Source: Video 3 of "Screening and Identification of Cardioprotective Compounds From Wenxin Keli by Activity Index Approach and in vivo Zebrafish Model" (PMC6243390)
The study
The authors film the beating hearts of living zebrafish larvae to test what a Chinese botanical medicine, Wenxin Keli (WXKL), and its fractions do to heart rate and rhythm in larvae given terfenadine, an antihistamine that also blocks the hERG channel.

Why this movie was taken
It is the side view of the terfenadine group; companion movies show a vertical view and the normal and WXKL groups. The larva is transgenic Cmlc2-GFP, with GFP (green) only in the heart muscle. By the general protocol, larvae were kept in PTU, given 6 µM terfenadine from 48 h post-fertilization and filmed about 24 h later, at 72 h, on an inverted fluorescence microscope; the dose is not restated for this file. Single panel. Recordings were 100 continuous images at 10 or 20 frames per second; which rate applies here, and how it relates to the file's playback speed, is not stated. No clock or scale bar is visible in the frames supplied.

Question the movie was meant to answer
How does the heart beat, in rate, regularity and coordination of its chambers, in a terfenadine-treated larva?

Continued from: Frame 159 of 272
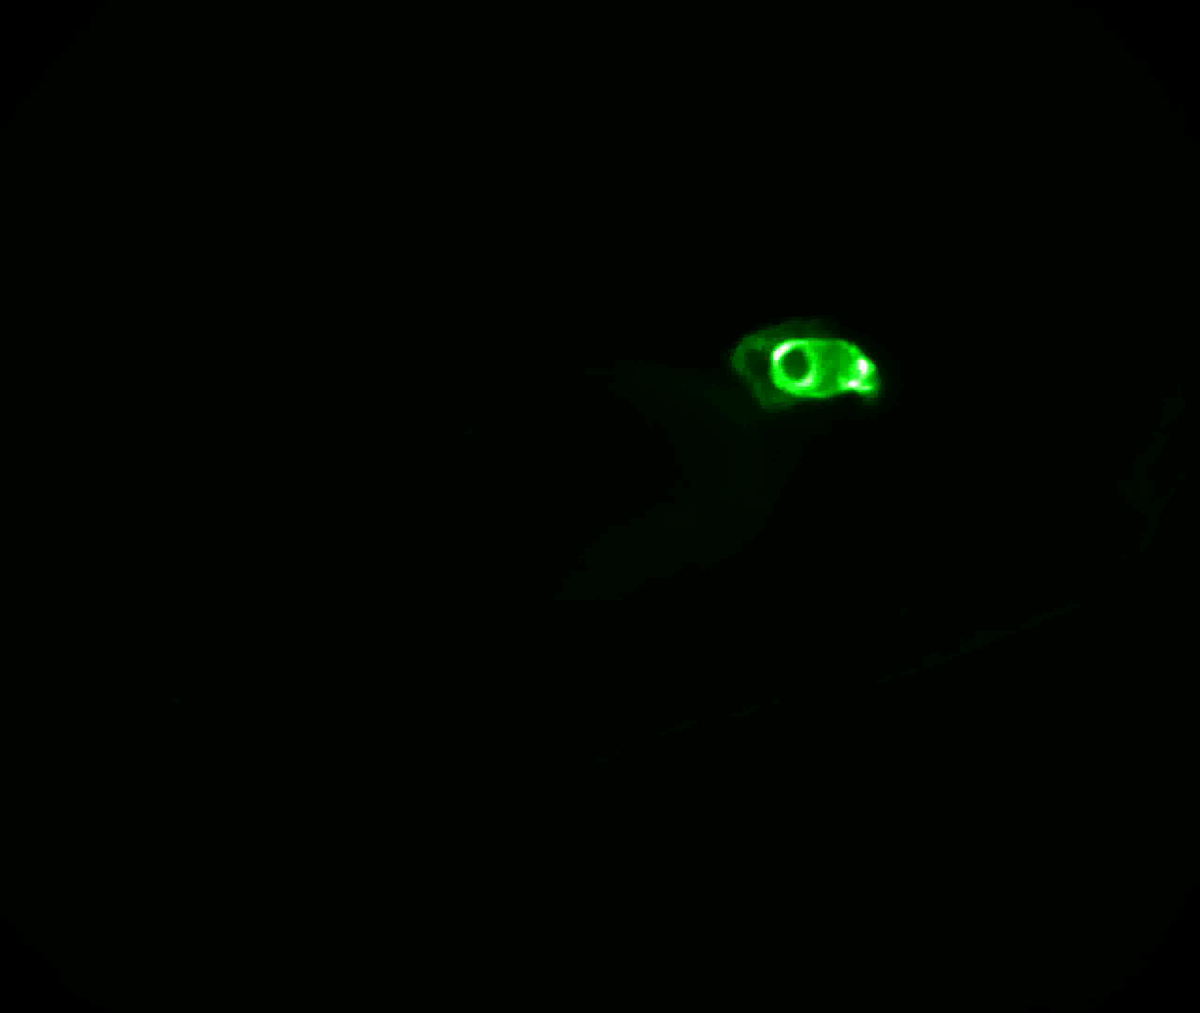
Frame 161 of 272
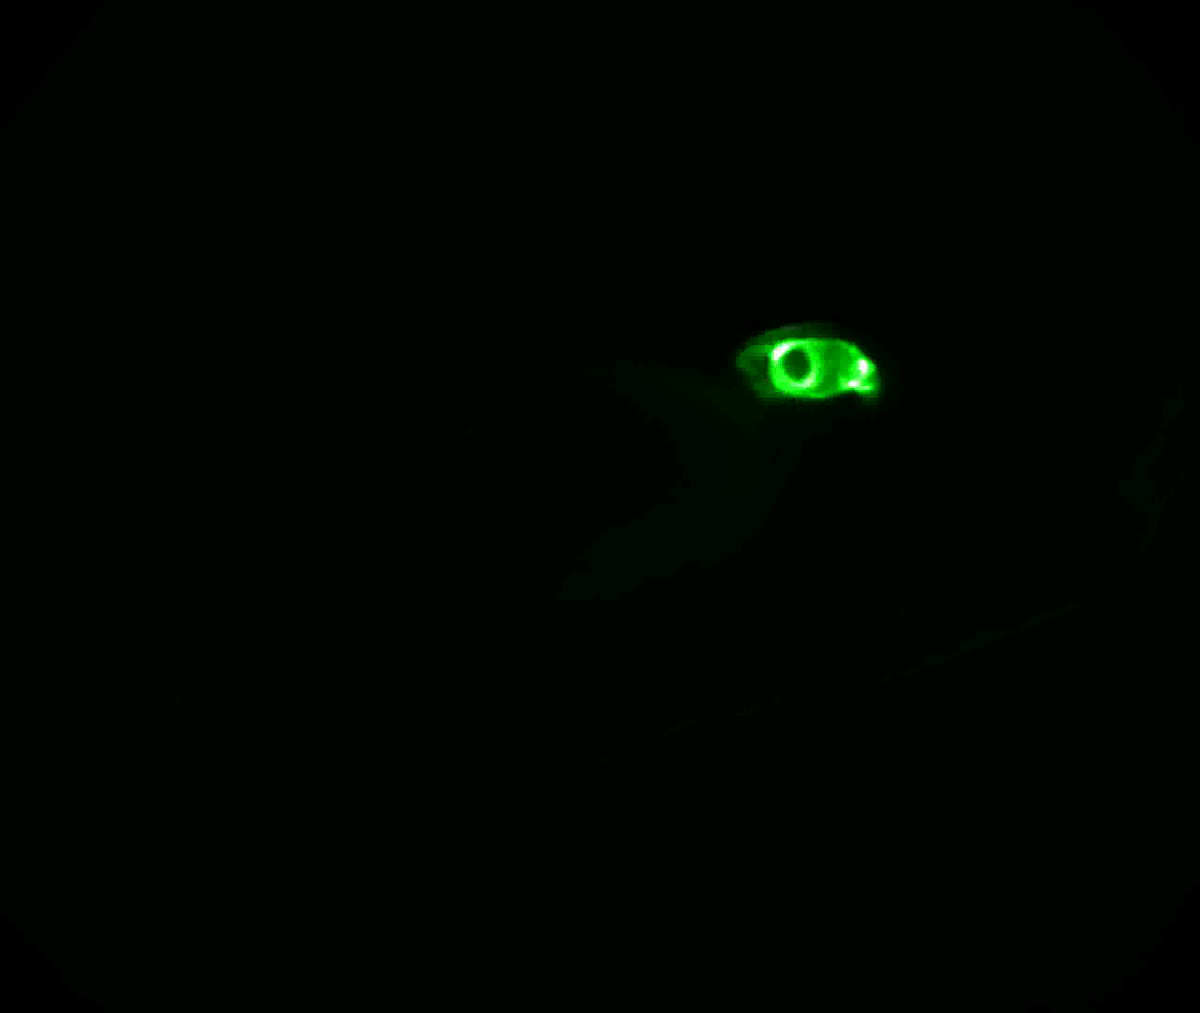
The atrium's contraction has deepened and spread around its visible wall, so its muscle still responds strongly, but the ventricle shows no sign of filling. The atrial underside lifts markedly toward the ventricle, its roof sinks and its free tip draws in further. Its cavity shrinks, and labelled muscle brightens where the roof meets the ring, as expected when shortening myocytes bunch together, although overlap with the ring could add to this.

The ventricle's middle and outflow end stay narrow and bright. This better supports an atrium contracting against a ventricle that is still contracted or stiff, because the stronger squeeze still fails to distend it. Some atrial blood may flow back toward the veins, but unlabelled blood cannot show this. Prolonged ventricular contraction from delayed repolarization fits; in other terfenadine-treated larvae the ventricle likewise stayed contracted through missed beats [PMC8533351]. Whether this impulse also goes unanswered is not yet seen.

The ring's opening changes shape slightly but barely changes in area as the atrial contraction deepens, so its size does not simply follow atrial contraction, weakening the contracting-atrioventricular-ring idea.

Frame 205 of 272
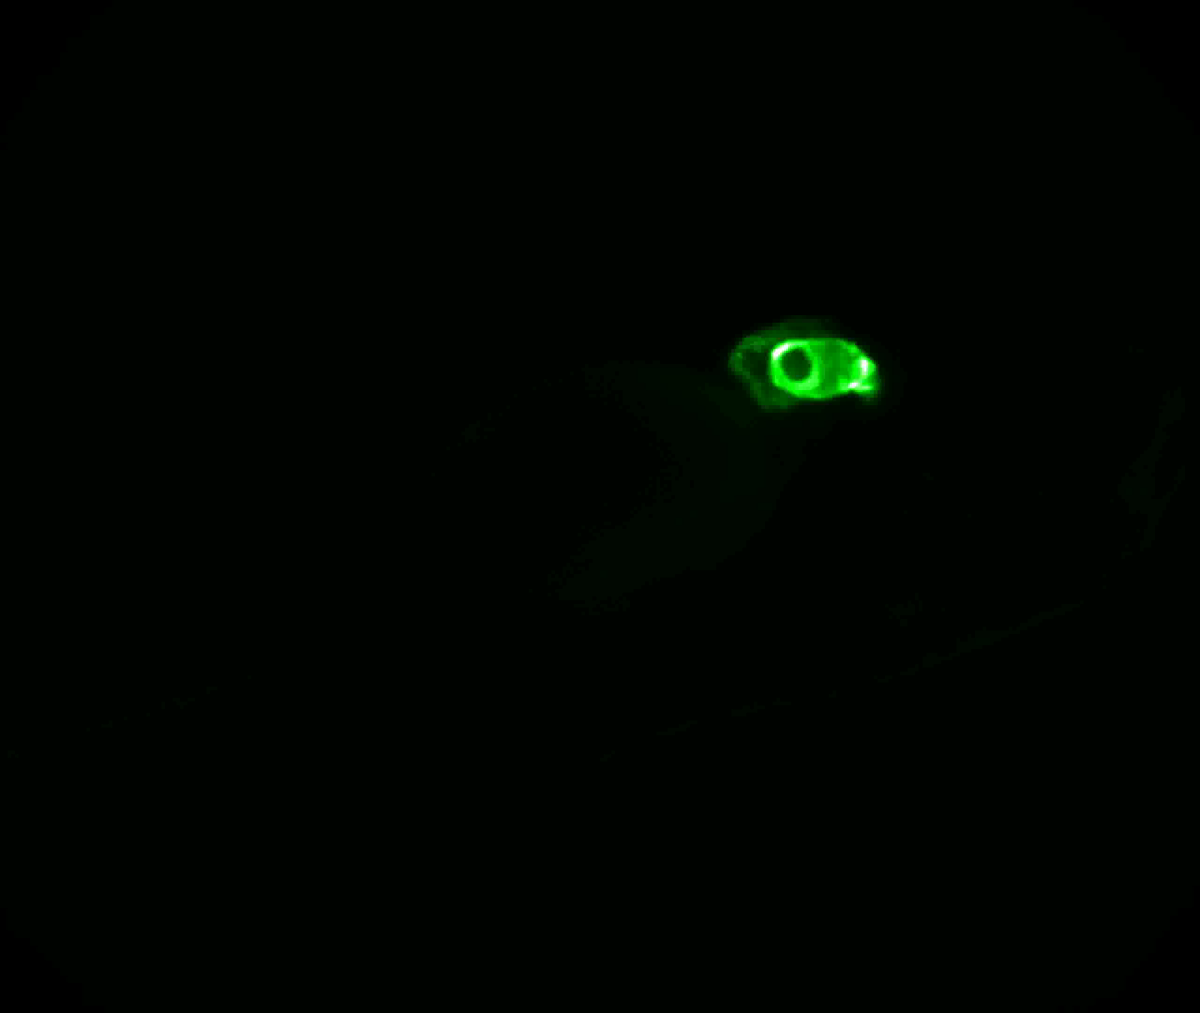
The atrium relaxes and refills, contracts again at about frames 180–184, then refills and rests through the current frame, while the ventricle neither distends nor squeezes. The atrium's free tip and underside move out and its cavity clears as venous blood stretches the wall; at 183 the tip and underside are drawn in and the cavity clouds before the same filling returns, complete by about 193.

The ventricle's height recovers slightly by about 170, suggesting partial relaxation, but its length and its narrow, bright middle and outflow end hardly change. Neither the contraction at 161 nor that at 183 is answered, and the sampling is close enough that a beat like that of 150–155 should have shown. This is the third group of three atrial beats with one ventricular beat, so 3:1 block fits better than 2:1. Delayed repolarization could hold the muscle contracted and refractory through both impulses; failed conduction, with a poorly filled resting ventricle, is an alternative.

The ring narrows and its lower rim brightens at 183, then reverses as the atrium fills. That restores its link to the atrial cycle, which I doubted at 161, although atrial tugging could tilt it just as well.

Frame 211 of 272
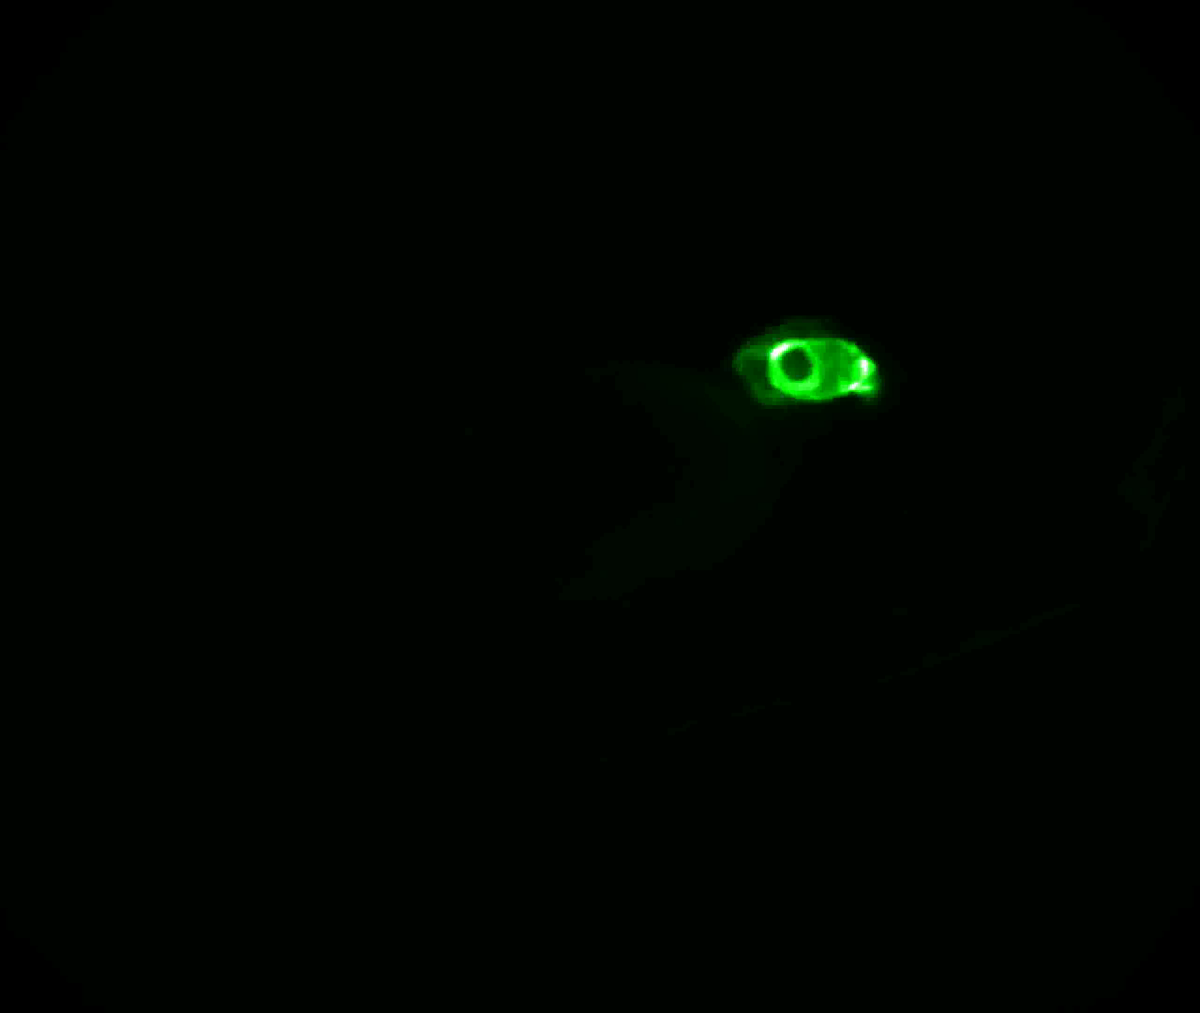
The atrium contracts again after another long rest, and the ventricle is just beginning to enlarge. The atrium's free tip draws toward the ventricle, its roof sinks and its underside lifts a little. Faint label spreads across the formerly clear cavity, as expected when the wall bunches together over a smaller blood space.

The ventricle's middle and outflow end still stay narrow and bright, but its atrial-side wall moves outward toward the atrium and its height increases, so the chamber grows by about 2% in each direction while the ring's opening keeps nearly the same size. Atrial shortening could tug the atrioventricular junction this way, but early filling is the likelier reading, because the atrial beats at 29, 51, 95, 117, 161 and 183 left the ventricle's size almost unchanged.

This beat comes about 30 frames after the last, the same long interval that preceded the filling beats at 81 and 147. It should therefore be the one the ventricle accepts, if recovery time sets the block. It is too early in the beat to show whether the impulse is conducted.

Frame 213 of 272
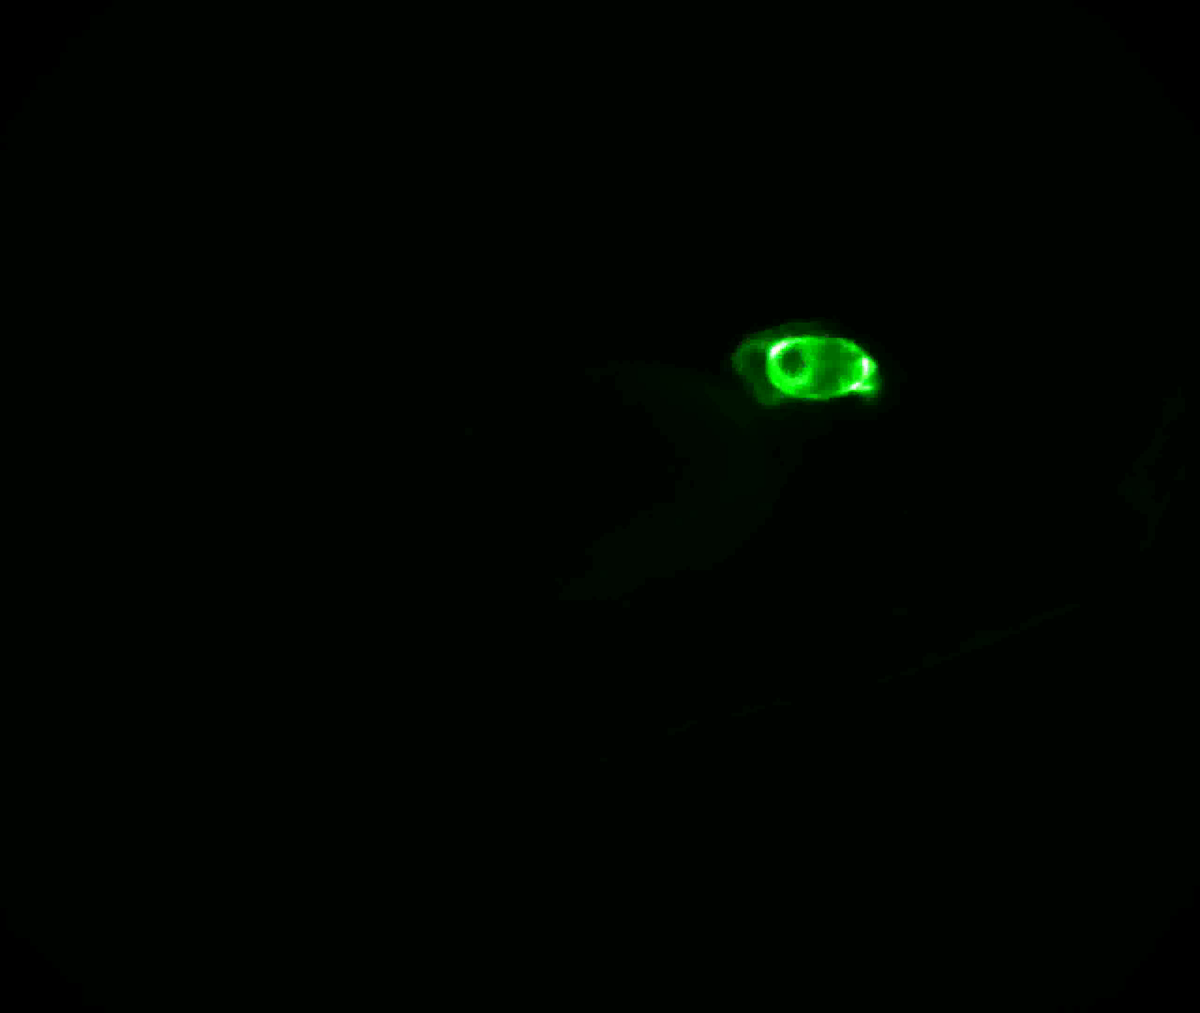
The ventricle is now filling, so the atrial contraction that had barely affected it at 211 has moved blood across the canal. Its upper wall and atrial-side edge are further out than at rest, its middle dims by about a fifth and widens, and muscle at the outflow end stretches into a thinner rim. The atrium is already relaxing in part: its cavity clears near the free tip while its roof stays drawn in.

This distension argues against a permanently stiff ventricle. The narrow state through 161 and 183 was more probably sustained contraction or poor filling, since released. Delayed repolarization could produce that, so that only the atrial beat after each long pause finds recovered muscle. The filling is the fourth of its kind, after those at 18, 84 and 150, and comes at a nearly constant spacing of about 65 frames, so the ventricle's own cycle is slow but regular. No ejection has followed yet.

The ring's opening shrinks by about half as the ventricle enlarges, which confirms that it is not a gauge of ventricular volume; an atrioventricular muscle ring or a tilting fold still fits.

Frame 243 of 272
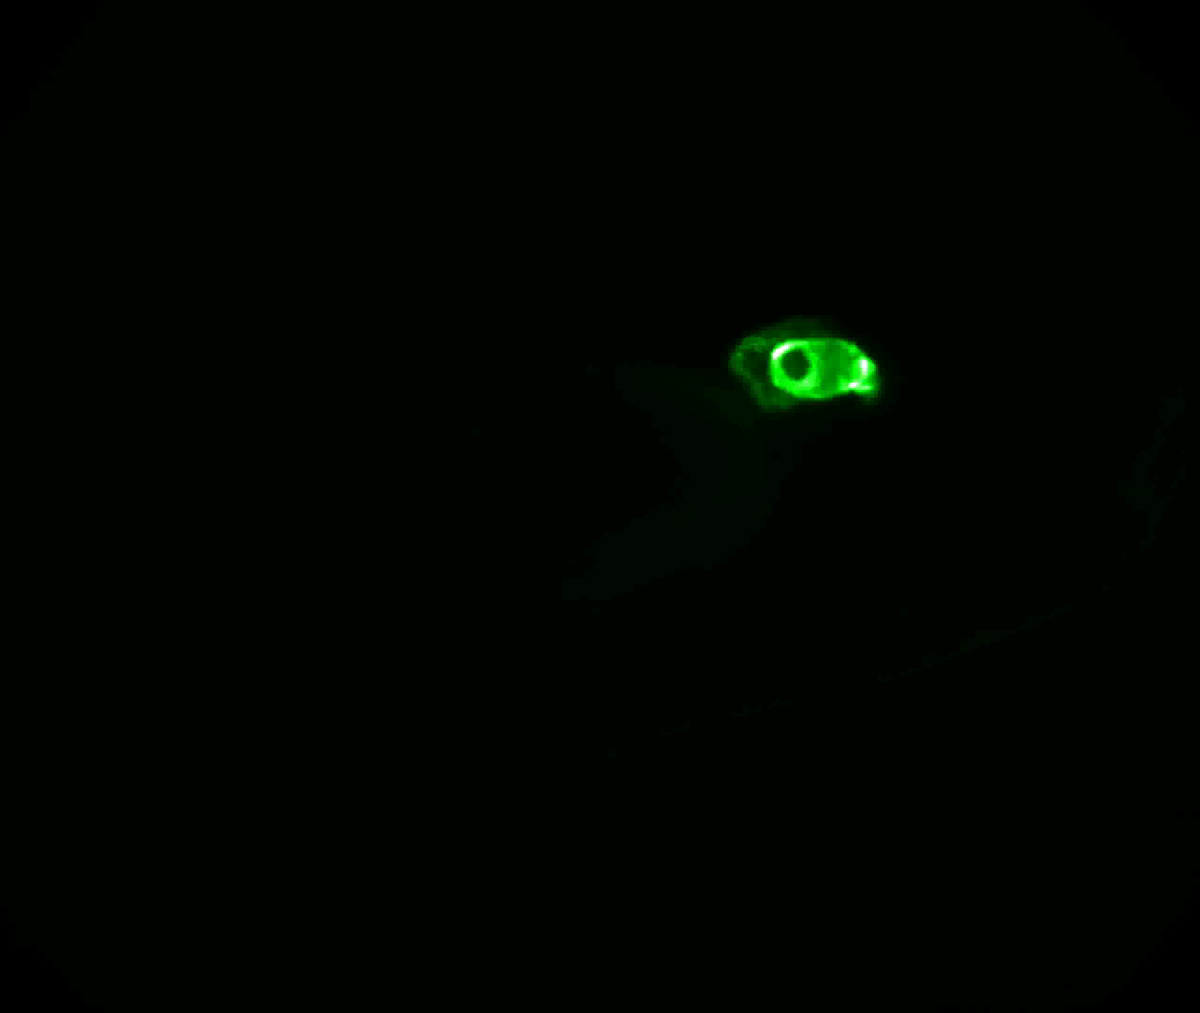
The ventricle now completes the beat that its filling at 213 prepared, strengthening the case that this atrial impulse was conducted. By 218 to 223 its atrial-side and upper walls draw inward, its middle brightens and the outflow-end muscle bunches, while the atrium's free tip stays out and its cavity is clear. Recoil may contribute, but shrinkage along several walls to slightly below the pre-filling size fits active, still shallow systole.

At frames 224–226 the atrium contracts again, its tip drawing in and its underside lifting sharply, yet the ventricle does not widen. By 228 the atrium is already re-expanding, and it refills through the current frame. The ventricle's height recovers slightly and its middle dims a little, suggesting partial relaxation at most, and no second squeeze occurs. Delayed repolarization could leave the ventricle contracted or refractory for this early impulse.

A distending beat, a squeeze and then a non-distending beat follow the same order and spacing as at 15–30, 81–96 and 147–161. The rhythm is thus irregular within each cycle but repeats from cycle to cycle.

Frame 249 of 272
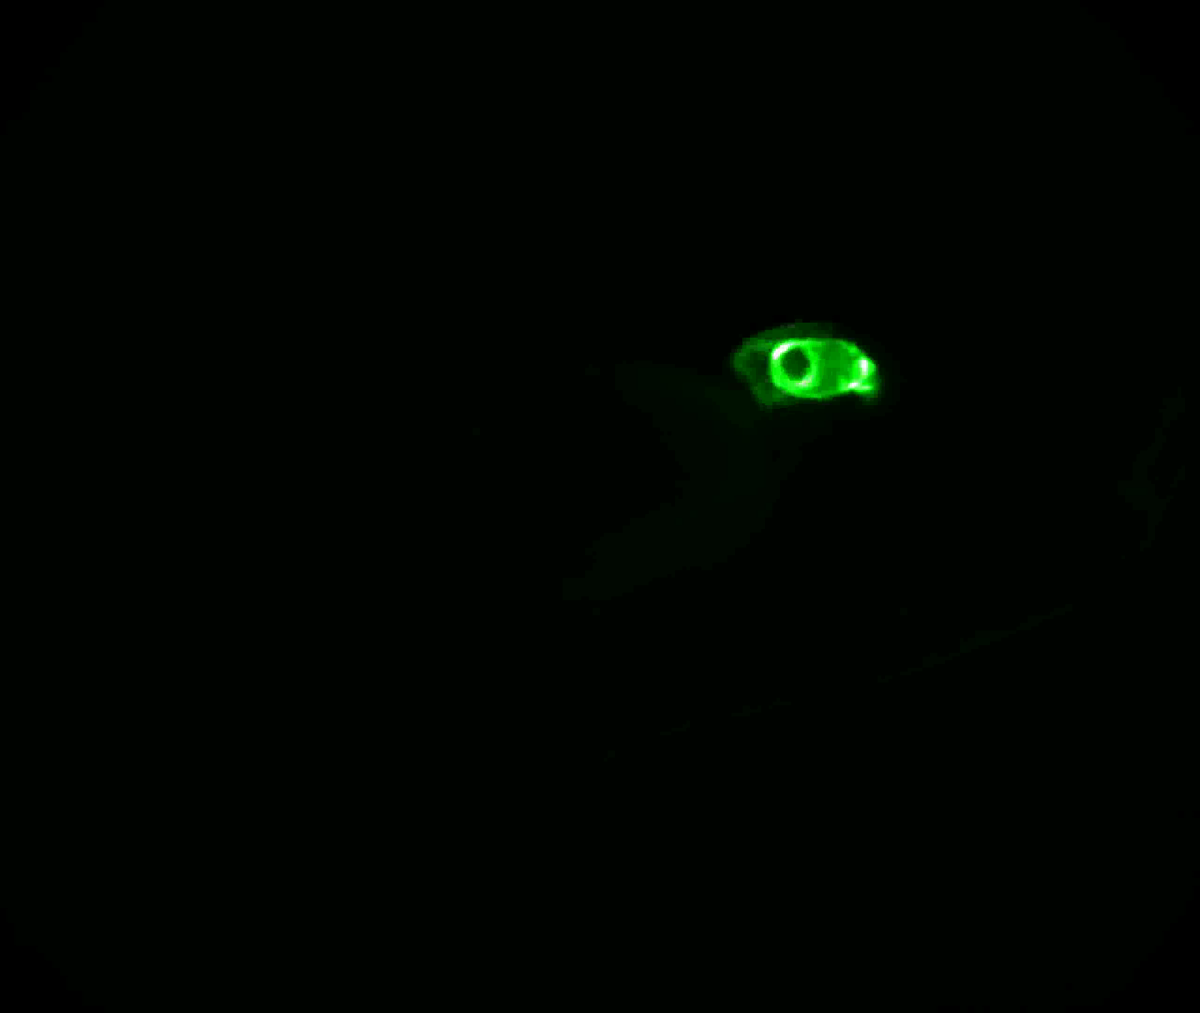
The atrium contracts strongly once more and starts refilling, yet the ventricle neither distends nor squeezes. By frame 246 the atrium's free tip is pulled toward the ventricle, its roof has sunk, its underside has lifted and its cavity has clouded as the muscle bunches. By the current frame the tip and underside have swung back out and the cavity is clearing, while the roof still lags.

The ventricle's middle and outflow end stay almost unchanged. The ring's opening narrows and its lower rim brightens with the atrial squeeze, then it partly reopens, again following the atrium.

This is the second atrial contraction without visible ventricular filling since the squeeze at 218 to 223, after the one at 224–226. Strict 2:1 block would predict a conducted beat here. Instead the third beat of the group is again unanswered, as at 51, 117 and 183, so one ventricular beat per three atrial beats is the consistent pattern. Prolonged ventricular refractoriness could cause it, and so could conduction that fails repeatedly at the canal. A late ventricular response to this beat could still follow.

